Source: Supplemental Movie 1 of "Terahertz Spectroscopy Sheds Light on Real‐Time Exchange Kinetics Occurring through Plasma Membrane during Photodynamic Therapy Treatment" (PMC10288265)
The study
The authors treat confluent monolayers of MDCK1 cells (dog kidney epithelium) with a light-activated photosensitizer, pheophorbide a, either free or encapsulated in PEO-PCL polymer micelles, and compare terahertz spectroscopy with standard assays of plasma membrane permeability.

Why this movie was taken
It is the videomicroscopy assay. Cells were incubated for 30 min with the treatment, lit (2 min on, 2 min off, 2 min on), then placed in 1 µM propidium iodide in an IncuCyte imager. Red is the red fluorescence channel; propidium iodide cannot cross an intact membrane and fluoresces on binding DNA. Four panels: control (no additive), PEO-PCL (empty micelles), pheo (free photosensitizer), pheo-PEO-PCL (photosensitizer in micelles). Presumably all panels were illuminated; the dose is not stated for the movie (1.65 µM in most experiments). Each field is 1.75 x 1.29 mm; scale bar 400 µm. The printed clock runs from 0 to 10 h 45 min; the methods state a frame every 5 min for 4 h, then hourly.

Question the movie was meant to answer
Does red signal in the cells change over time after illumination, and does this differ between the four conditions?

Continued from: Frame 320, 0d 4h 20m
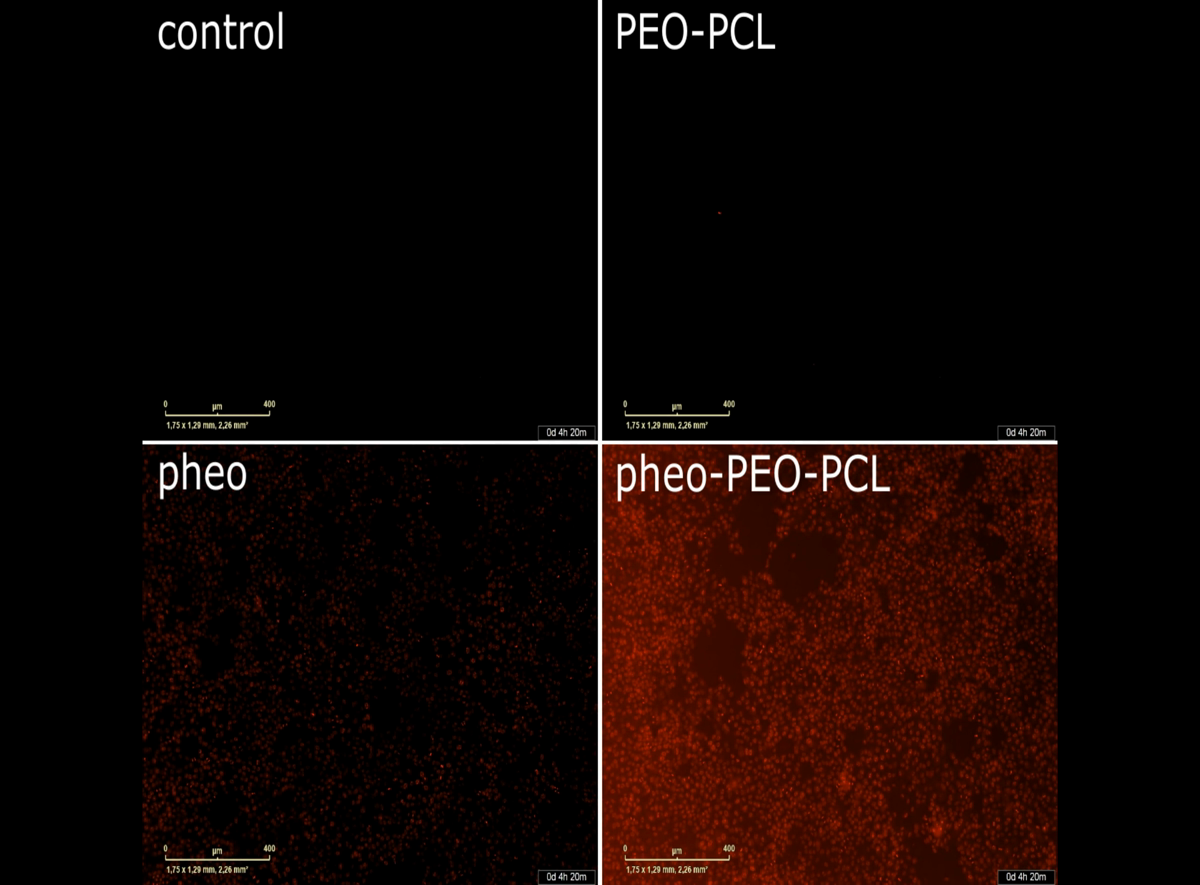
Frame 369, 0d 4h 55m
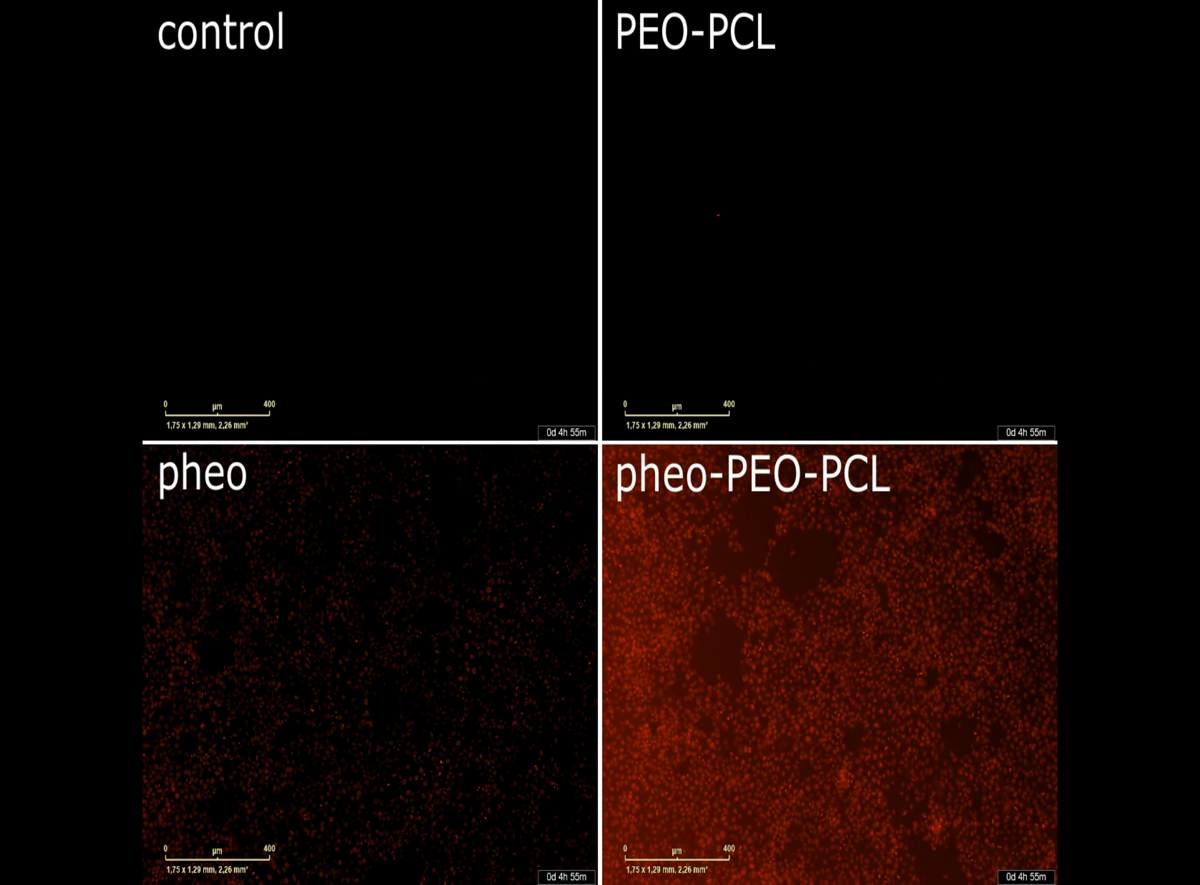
Membrane failure is now close to its plateau in both photosensitized monolayers. Over 35 minutes neither gains more than about 1 to 2% in propidium iodide-labelled nuclei. In pheo-PEO-PCL, the permeabilised cells remain attached, and the dark areas keep their outlines and lone nucleus, so neither migration nor detachment is visibly reshaping the sheet.

Free pheophorbide cells level off with labelled nuclei nearly as dense as with micelles, so their slower course has largely caught up. Their nuclei remain about a third dimmer above their surroundings. Cells that labelled early and late in this well reach the same brightness, so partial leakage or resealing in some cells is not needed; a well-wide difference in focus, background or free dye is at least as likely. Control cells still keep their barrier. With empty micelles, the labelled object and the faint second one have slowly shifted relative to each other, by roughly 90 µm since 1 h 50 min, so at least one is loose or carried by a moving living sheet.

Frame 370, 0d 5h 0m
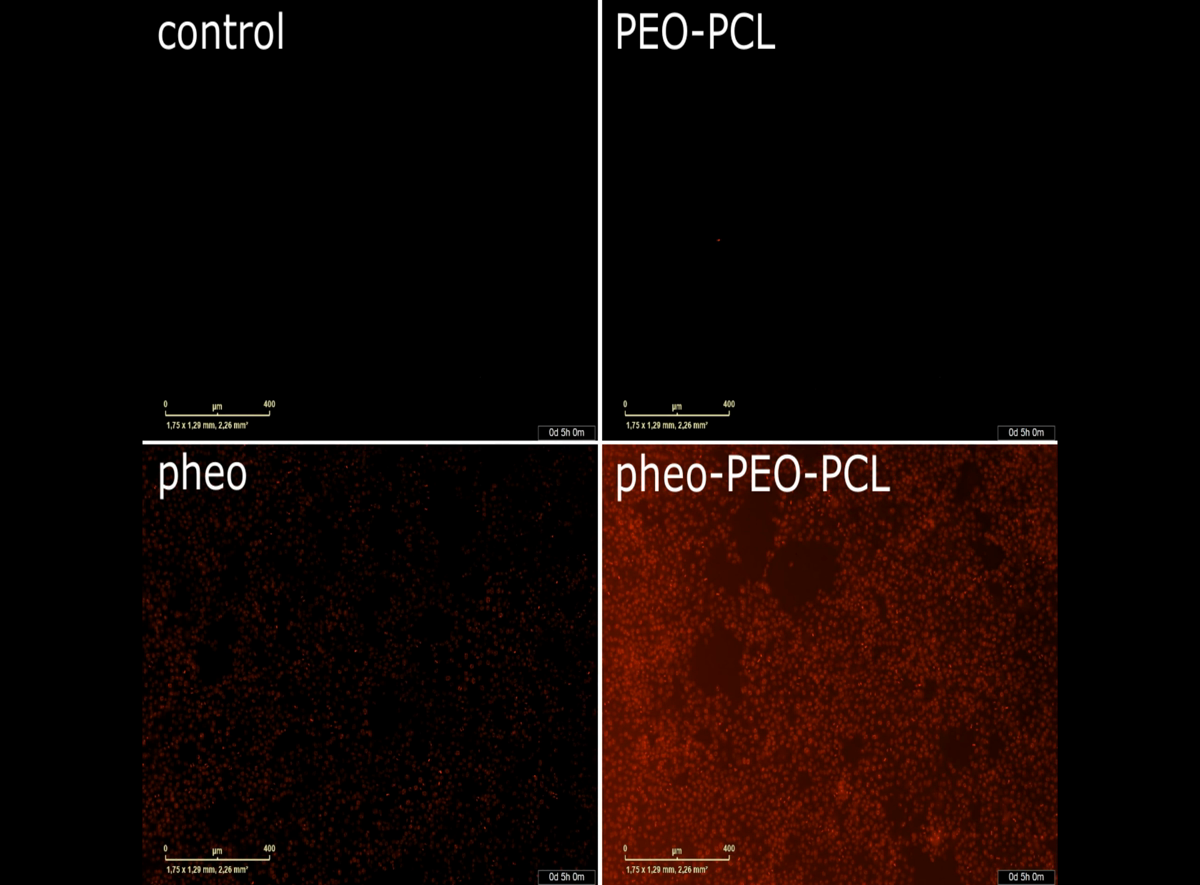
The photosensitized monolayers remain near their plateau, and no population of cells visibly gains or loses its barrier in these five minutes. In pheo-PEO-PCL, the permeabilised cells keep the same arrangement of propidium iodide-labelled nuclei.

The nuclei, the dark areas and the lone nucleus inside one of them all shift together by about 30 µm, which is the field being repositioned, not cells migrating. That shared shift suggests the lone nucleus is anchored to the substrate like its neighbours, so it is probably a dead cell still attached within a cell-free gap, not floating debris. With empty micelles, the labelled object and the faint second one move about 70 µm in the same direction and keep their spacing, so that well is repositioned too and neither cell moved by itself.

Free pheophorbide cells show no clear change, and their labelled nuclei stay dense but dim, consistent with levelling off, though five minutes is too short to exclude slow failure. Control cells still exclude the dye, and no further cell labels with empty micelles.

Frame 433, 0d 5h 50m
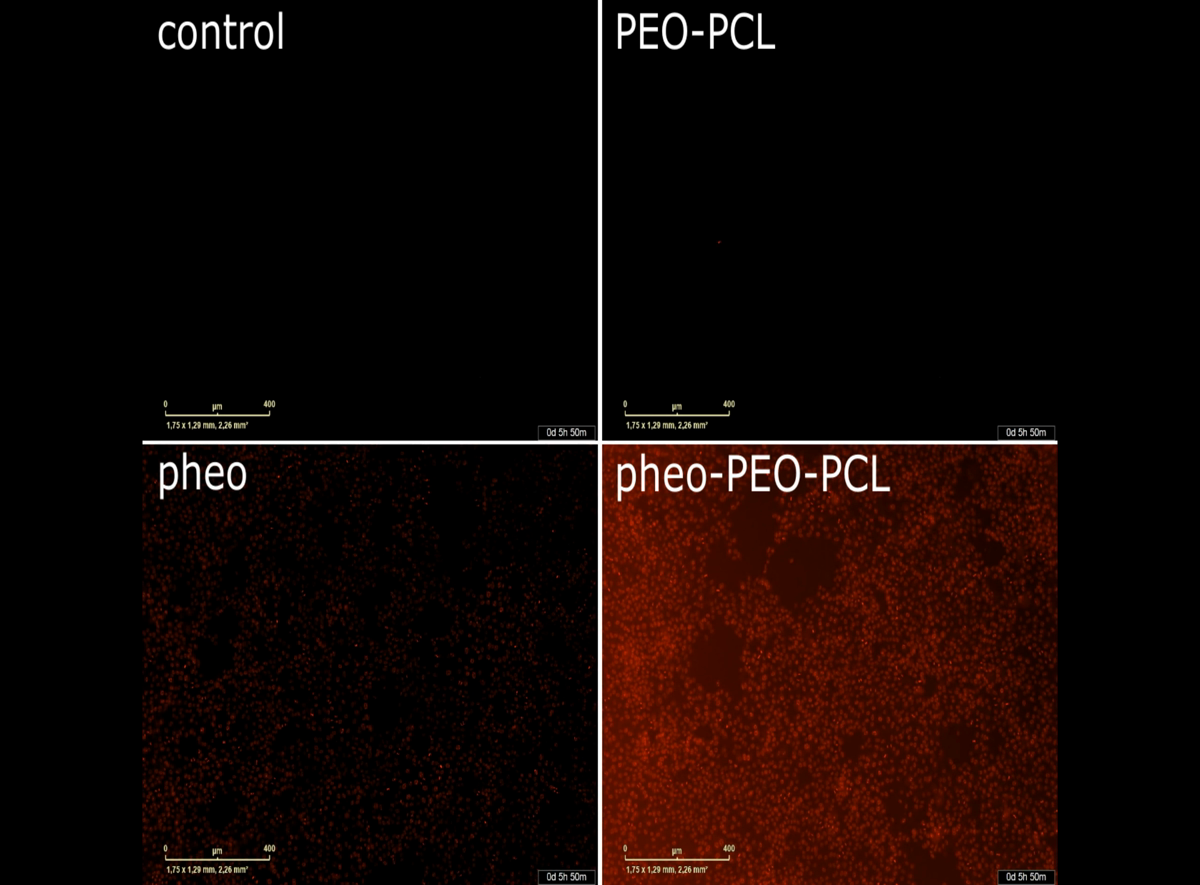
The photosensitized monolayers stay on their plateau: over 50 minutes labelled nuclei rise by only about 2% in each, as scattered stragglers. In pheo-PEO-PCL, nuclear brightness barely changes, as expected once accessible DNA is stained. The permeabilised cells also hold their positions, so nearly six hours into the recording the dead sheet still has not visibly peeled away.

The large dark areas keep their outlines, with labelled nuclei fixed around them. Healthy MDCK sheets are known to close gaps by crawling inward (PMC3053312). If these are cell-free gaps, their stable margins fit rim cells that have lost the ATP and ion balance needed for migration, although unlabelled living cells inside would be invisible here.

Free pheophorbide cells level off with close to nine labelled nuclei for every ten in the micelle field, around dark areas with stable outlines of their own. Most of that sheet has therefore lost its barrier as well, although cells still excluding the dye cannot be counted in this channel. Control and empty-micelle cells still show no spreading loss of barrier.

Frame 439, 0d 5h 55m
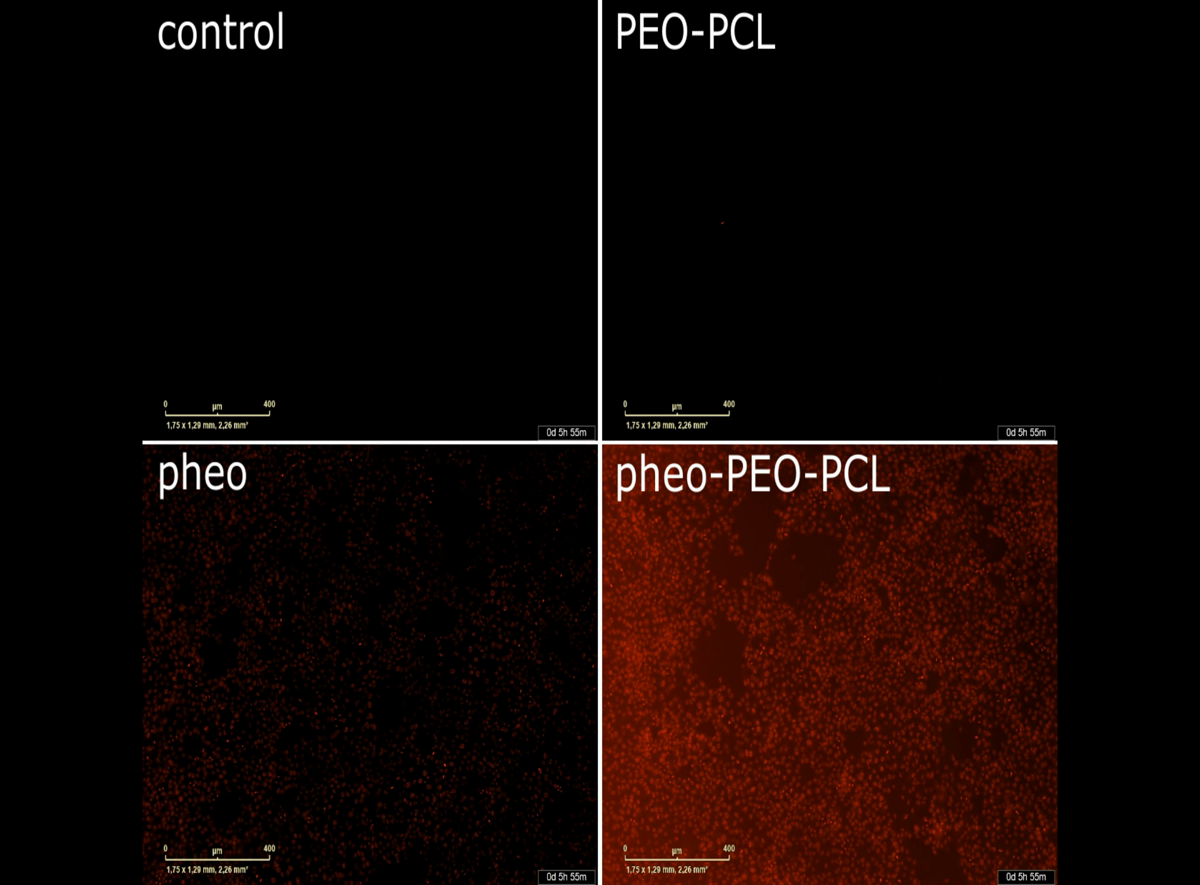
The photosensitized monolayers remain on their plateau, and no group of cells visibly gains or loses its barrier in these five minutes. In pheo-PEO-PCL, the same propidium iodide-labelled nuclei surround the same dark areas, with the lone nucleus still inside one of them. Free pheophorbide cells keep their dense, dim pattern apart from a small shift of the whole field; slightly more dim nuclei can be made out, which a small focus change would explain.

The main labelled object in the empty-micelle condition is displaced by roughly 60 µm, clearly more than the nuclei in either pheophorbide panel. The much fainter second object moves the same distance in the same direction, and their spacing stays constant to within a few µm. Independent drift would not do that, so this is a repositioning of the well, and the brighter object is probably a dead cell lying on or in the sheet. No further cell labels there or in the control, so neither sheet shows loss of its barrier.

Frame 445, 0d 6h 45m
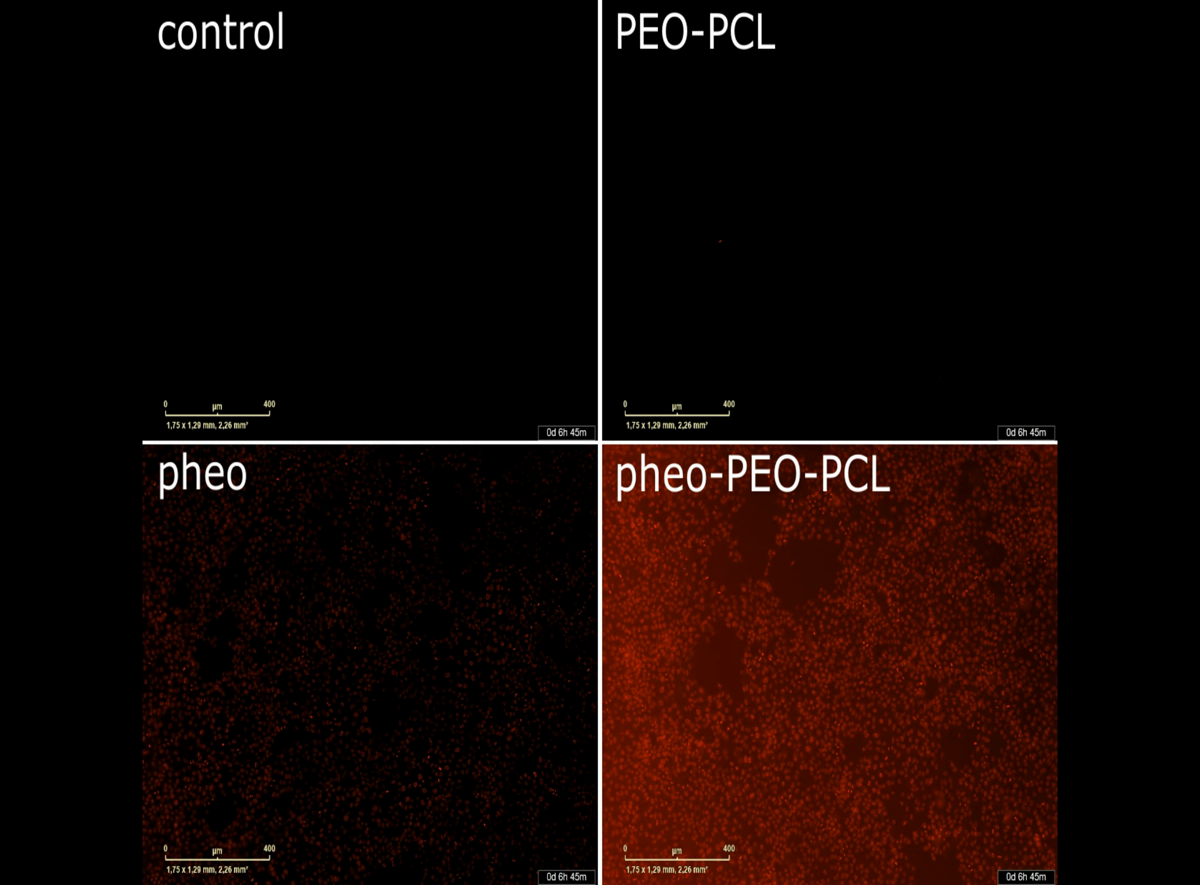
The photosensitized monolayers have probably passed through most of the membrane failure their dose can cause, since over these 50 minutes labelled nuclei rise by no more than 1 to 2% in each. In pheo-PEO-PCL, the permeabilised cells keep their arrangement around the dark areas and the lone nucleus. Nuclei stand out slightly less because the haze between them, also inside the dark areas, has brightened by about a tenth. The nuclei themselves are no dimmer, so I would not read it as DNA breakdown or dye loss; nucleic acid or photosensitizer shed into the medium, or an imaging step, could add such haze. Free pheophorbide cells show a little of the same haze at one side, and their labelled nuclei remain dense, at about 90% of the micelle count.

The main labelled object with empty micelles moves by about 55 µm, and the faint second one by about as much in the same direction, while both pheophorbide fields shift roughly 20 µm that way. This is again repositioning of the well. Control and empty-micelle cells otherwise still exclude the dye.

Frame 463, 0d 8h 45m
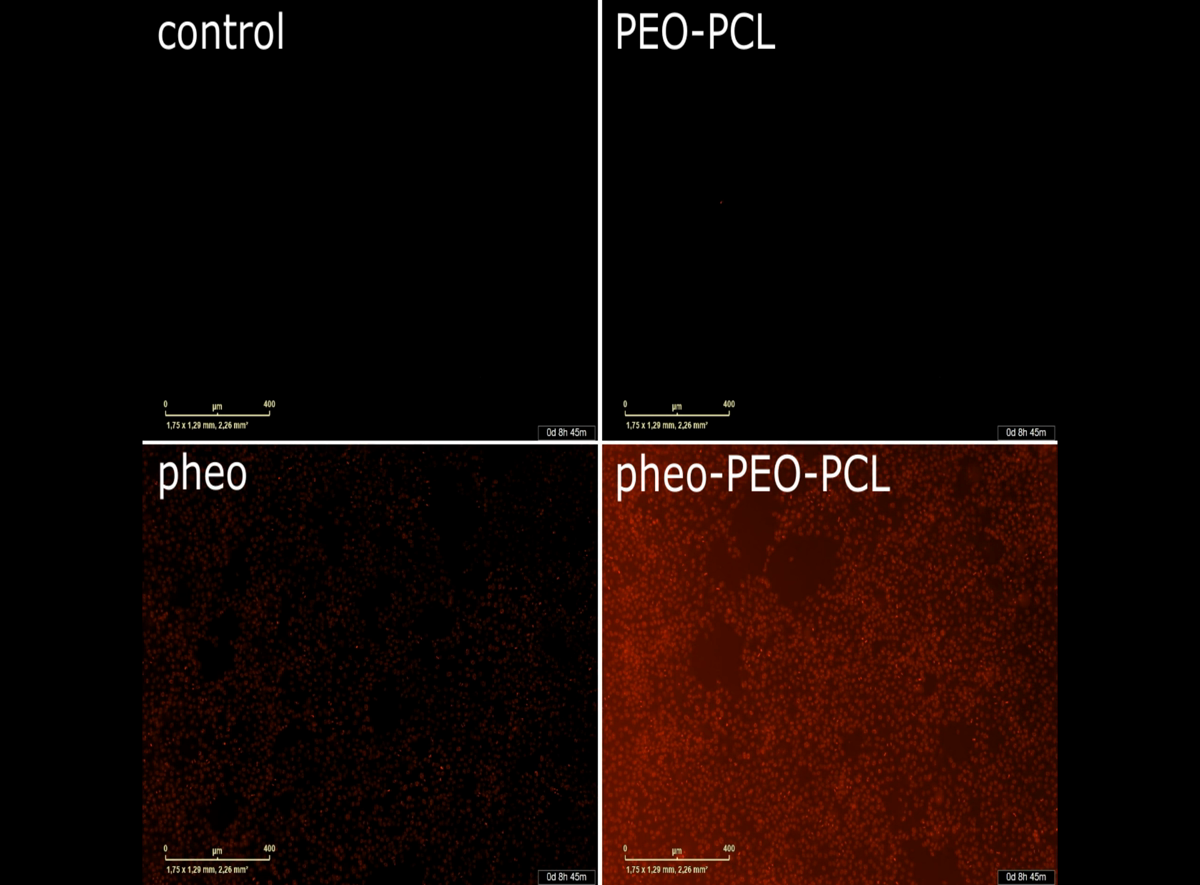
The photosensitized monolayers still show no new wave of membrane failure two hours on, so the injury from a few minutes of light seems largely spent. In pheo-PEO-PCL, the permeabilised cells stay attached around the same dark areas and lone nucleus. Their propidium iodide-labelled nuclei keep their overall brightness but stand out about a tenth less, because haze also rises inside the dark areas. Slow release of nucleic acids or photosensitizer from dead cells could do this, but an optical change could too, and no individual nuclei clearly disappear. Free pheophorbide cells gain only about 2% more labelled nuclei, already more than 90% of the micelle density, so the two sheets are now similar in how many cells have leaked.

The main labelled object with empty micelles moves about 115 µm, mostly within the first hour, far more than either pheophorbide field. The faint second object makes the same move, and their spacing ends nearly unchanged, so the well was repositioned and drift is not needed. No other cell labels there or in the control, so both sheets appear to keep their barrier.

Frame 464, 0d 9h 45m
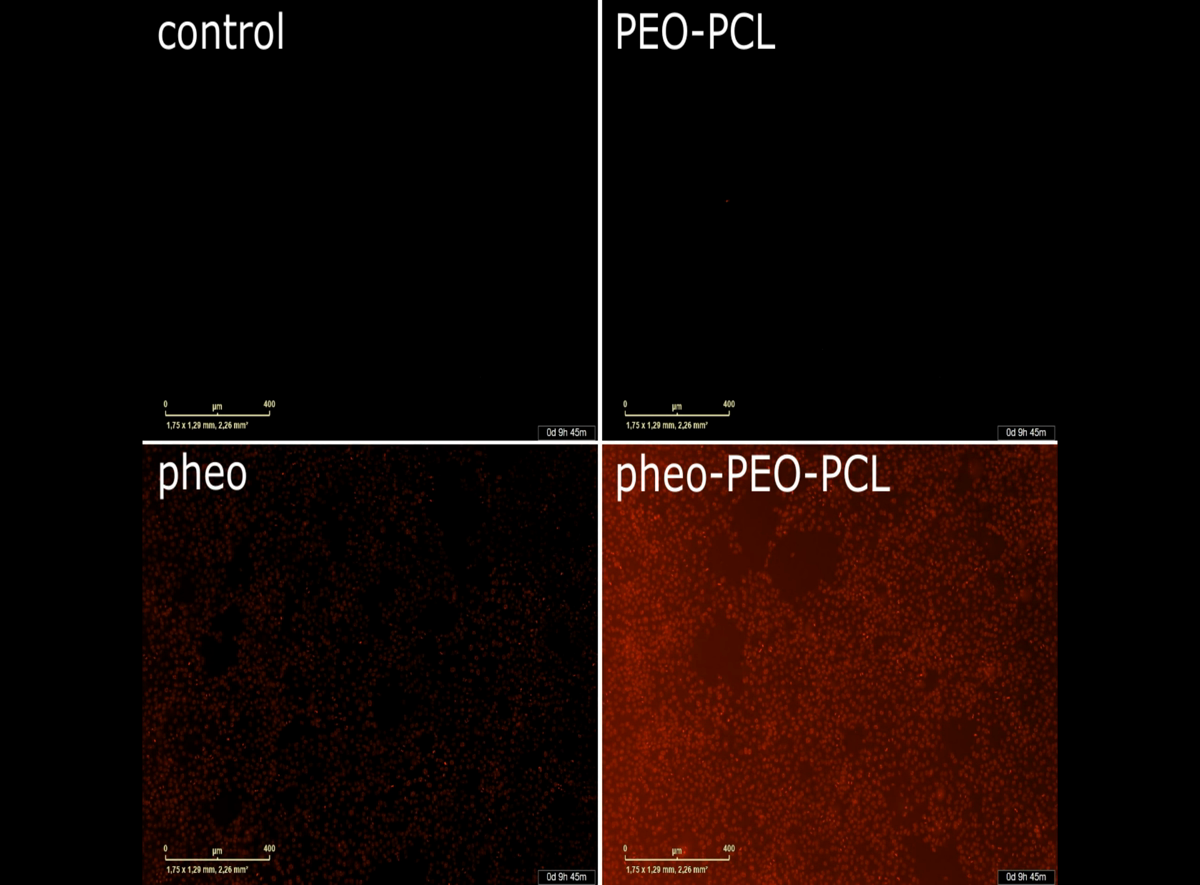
The photosensitized monolayers have stayed in their end state for another hour, with no new group of cells losing its barrier. In pheo-PEO-PCL, the permeabilised cells remain attached around the same dark areas and lone nucleus, all moving together by about 15 µm as the field repositions. The haze inside the dark areas rises slightly further, so nuclei stand out a little less, but they are neither dimmer nor fewer, and DNA breakdown gains no support. Free pheophorbide nuclei remain dim but dense, at about 94% of the micelle count, so by number of leaky cells the two treatments have nearly converged.

Both labelled objects with empty micelles shift by roughly 15 to 25 µm in the same direction as the pheophorbide fields, which fits material resting in place while the field is repositioned. No other cell labels there or in the control, so both sheets appear to keep their barrier.

